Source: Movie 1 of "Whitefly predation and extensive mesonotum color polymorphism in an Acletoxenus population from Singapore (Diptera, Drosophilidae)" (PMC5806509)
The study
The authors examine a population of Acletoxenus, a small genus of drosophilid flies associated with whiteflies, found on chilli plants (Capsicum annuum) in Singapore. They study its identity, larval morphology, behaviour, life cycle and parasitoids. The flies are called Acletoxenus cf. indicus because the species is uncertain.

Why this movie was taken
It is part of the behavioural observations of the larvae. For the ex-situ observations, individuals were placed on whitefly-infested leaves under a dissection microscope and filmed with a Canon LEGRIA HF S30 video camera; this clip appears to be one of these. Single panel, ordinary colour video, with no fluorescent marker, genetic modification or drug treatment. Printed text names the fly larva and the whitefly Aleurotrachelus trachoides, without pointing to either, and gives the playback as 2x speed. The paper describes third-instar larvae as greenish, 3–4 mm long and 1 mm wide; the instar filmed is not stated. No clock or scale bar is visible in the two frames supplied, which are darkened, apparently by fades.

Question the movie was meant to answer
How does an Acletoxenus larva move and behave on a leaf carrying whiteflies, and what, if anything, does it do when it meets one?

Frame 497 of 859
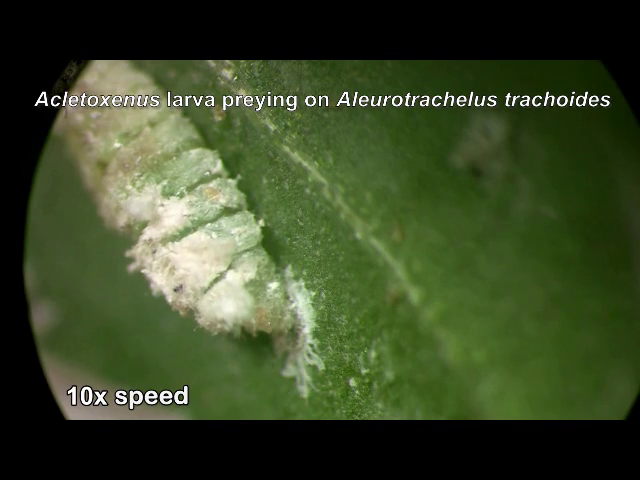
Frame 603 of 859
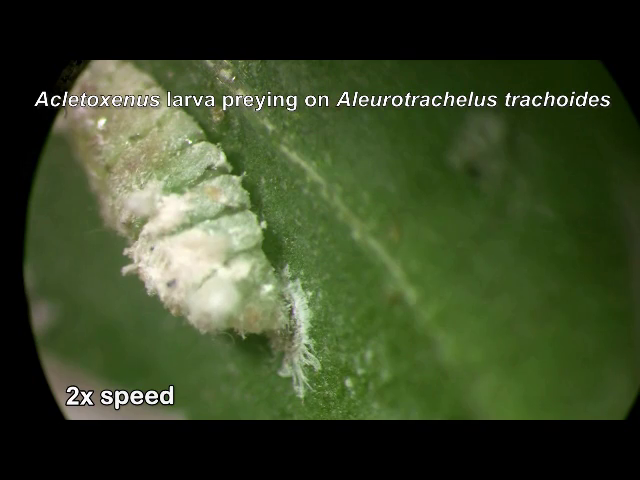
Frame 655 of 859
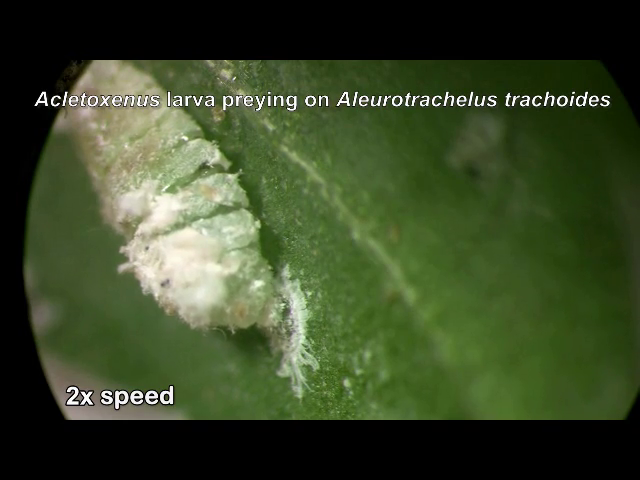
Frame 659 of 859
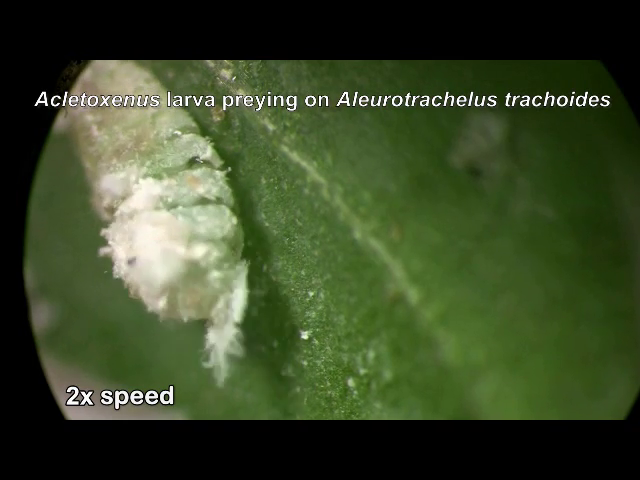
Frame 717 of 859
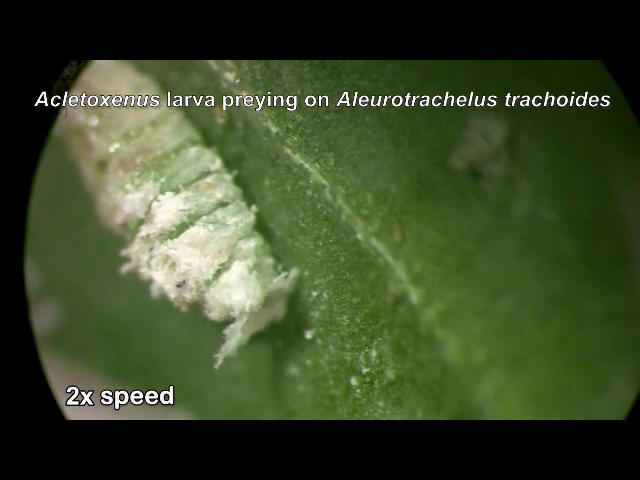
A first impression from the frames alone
The larva switches from long still contact to intermittent pulls, then to one sustained load that tears the prey free. Seen: the head stays on the prey without visible pulling until about frame 501. The front then shortens and relaxes repeatedly. A final shortening is held to 655, and the prey is off the leaf by 659. The earlier notes record the leaf being drawn along and springing back as the larva recoils. Inference: the larva may weaken the attachment by repeated loading, or change its motor programme when the meal ends or the flow of food falls. The background mentions stabbing and imbibing but gives no reason for detaching the prey.

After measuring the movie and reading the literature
Fly larva tugs its prey off the leaf
In one filmed meal a whitefly-eating fly larva stays almost still on its prey, then pulls four times until the prey comes off the leaf; much of the apparent length of the last pull comes from a change in playback speed.

Two limits come first. All durations in real time depend on the speed labels printed on the film, which I could not check independently. And there are only two meals, one in each of two edited clips.

In Movie 1 the larva is already on its whitefly when the picture opens. From frame 430 to 507 it hardly moves: the leaf beside the prey shifts by at most 0.5 px and the front lobe by less than 1 px. It then stretches slightly and shortens. The lobe comes back by up to 21 px, and leaf and prey are drawn along by almost 5 px. The shift is greatest beside the prey and fades up the leaf, so the animal is bending the leaf; a true jolt at frame 335 moves leaf and larva together.

Four pulls follow, with leaf peaks of 4.7, 4.75, 4.1 and 5.6 px. In the fourth, between frames 655 and 657, the leaf springs back and the prey comes away. The reader's quiet contact, repeated pulls and detachment are therefore seen, in this one meal.

The supposed change to one sustained load is less clear. Playback changes from 10x to 2x at frame 557, among the pulls. On screen the last pull is 3.1 to 9.4 times as long as the first; after conversion it is 0.6 to 1.9 times as long, depending on the definition. Widths relative to each pull's height make the first longer; time above 3-4 px of leaf shift makes the last longer, against my reading. The last pull is also cut short by release. Most of the contrast is playback, but a longer final hold is not excluded.

Do earlier pulls loosen the prey? Its offset from the leaf returns to 0.02-0.07 px after each, and equal leaf shifts move it no further later. The offset does reach its maximum, 1.0 px, in the last pull, where leaf shift is also greatest. No weakening is shown; hidden damage is untested.

In Movie 2 the larva also removes its prey after quiet contact, but with one pull that moves the leaf only 0.8 px. No earlier series appears in the parts that could be tracked. The series thus occurs in one of two meals, which speaks against a fixed programme.

The paper already says that emptied puparia get dislodged and are often glued to the larva. What is added is a small mechanical detail from one meal. Why the larva pulls, and whether the prey was empty, remain untested.

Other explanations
1) Earlier pulls weaken the attachment (about 15%). For: the prey comes off at a peak above rest much like pull 1's (3.6-4.1 vs 3.9 px), and prey-leaf offset rises to 1.0 px in pull 4, the largest before detachment. Against: offset at rest is 0.05 px before the pulls and 0.07, 0.03 and 0.02 px after pulls 1-3; at equal leaf shift it is not larger later (3-4 px: 0.67, 0.44, 0.20, 0.18 px for pulls 1-4; 4.5-5 px: 0.78 in pull 1, 0.56 in pull 4). In Movie 2 one small pull suffices.
2) A motor programme changing from intermittent to sustained loading (about 10%). For: above 3-4 px of leaf shift pull 4 is the longest even after conversion. Against: by height-relative widths pull 1 is longer; one event; not repeated in the other meal.
3) Pulls are part of feeding, such as reaching new tissue (about 20%). For: the prey stays at the head after release in both meals. Against: nothing shows fluid flow.
4) A failed attempt to leave with the hooks caught (about 10%). For: the Movie 1 head leaves once the prey is down. Not tested.
5) Handling or stage motion (<3%). Against: graded leaf shift and recoil at release. Movie 2 does contain handling: a dark object enters at 631.

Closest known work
Nearest opened: PMC5806509, the source. Same: prey is stabbed, emptied, dislodged and often glued on. Left as new: only the detail that, in one meal, four contractions drag the leaf before release. PMC4243723 (opened, passages): review naming Acletoxenus as a predator of Homoptera; no feeding mechanics in the passages returned. PMC8412377 (not opened; search opening only): hoverfly furtive predation and body size, not prey detachment. Searches in checks listed no paper on a fly larva pulling fixed prey free. Clausen and Berry 1932 and Ashburner 1981, which the paper cites for this behaviour, were not accessible, so a printed description may exist.

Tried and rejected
My first version said that the last pull was no longer than the first; testing seven definitions shows that this depends on the definition, so it was withdrawn. Tracking with a 14 px window saturated on the front lobe and was repeated with 28 px. The slip test found no residual shift after pulls 1-3, while the same measure jumps at the visible detachment. Movie 2 tracking of 531-559 failed (score 0.58) and was dropped; 629-691 was not tracked because of large image jumps. Prey tracking after detachment was invalid and not used. Not possible here: prey mass or fullness, force, a real-time record, or more meals.

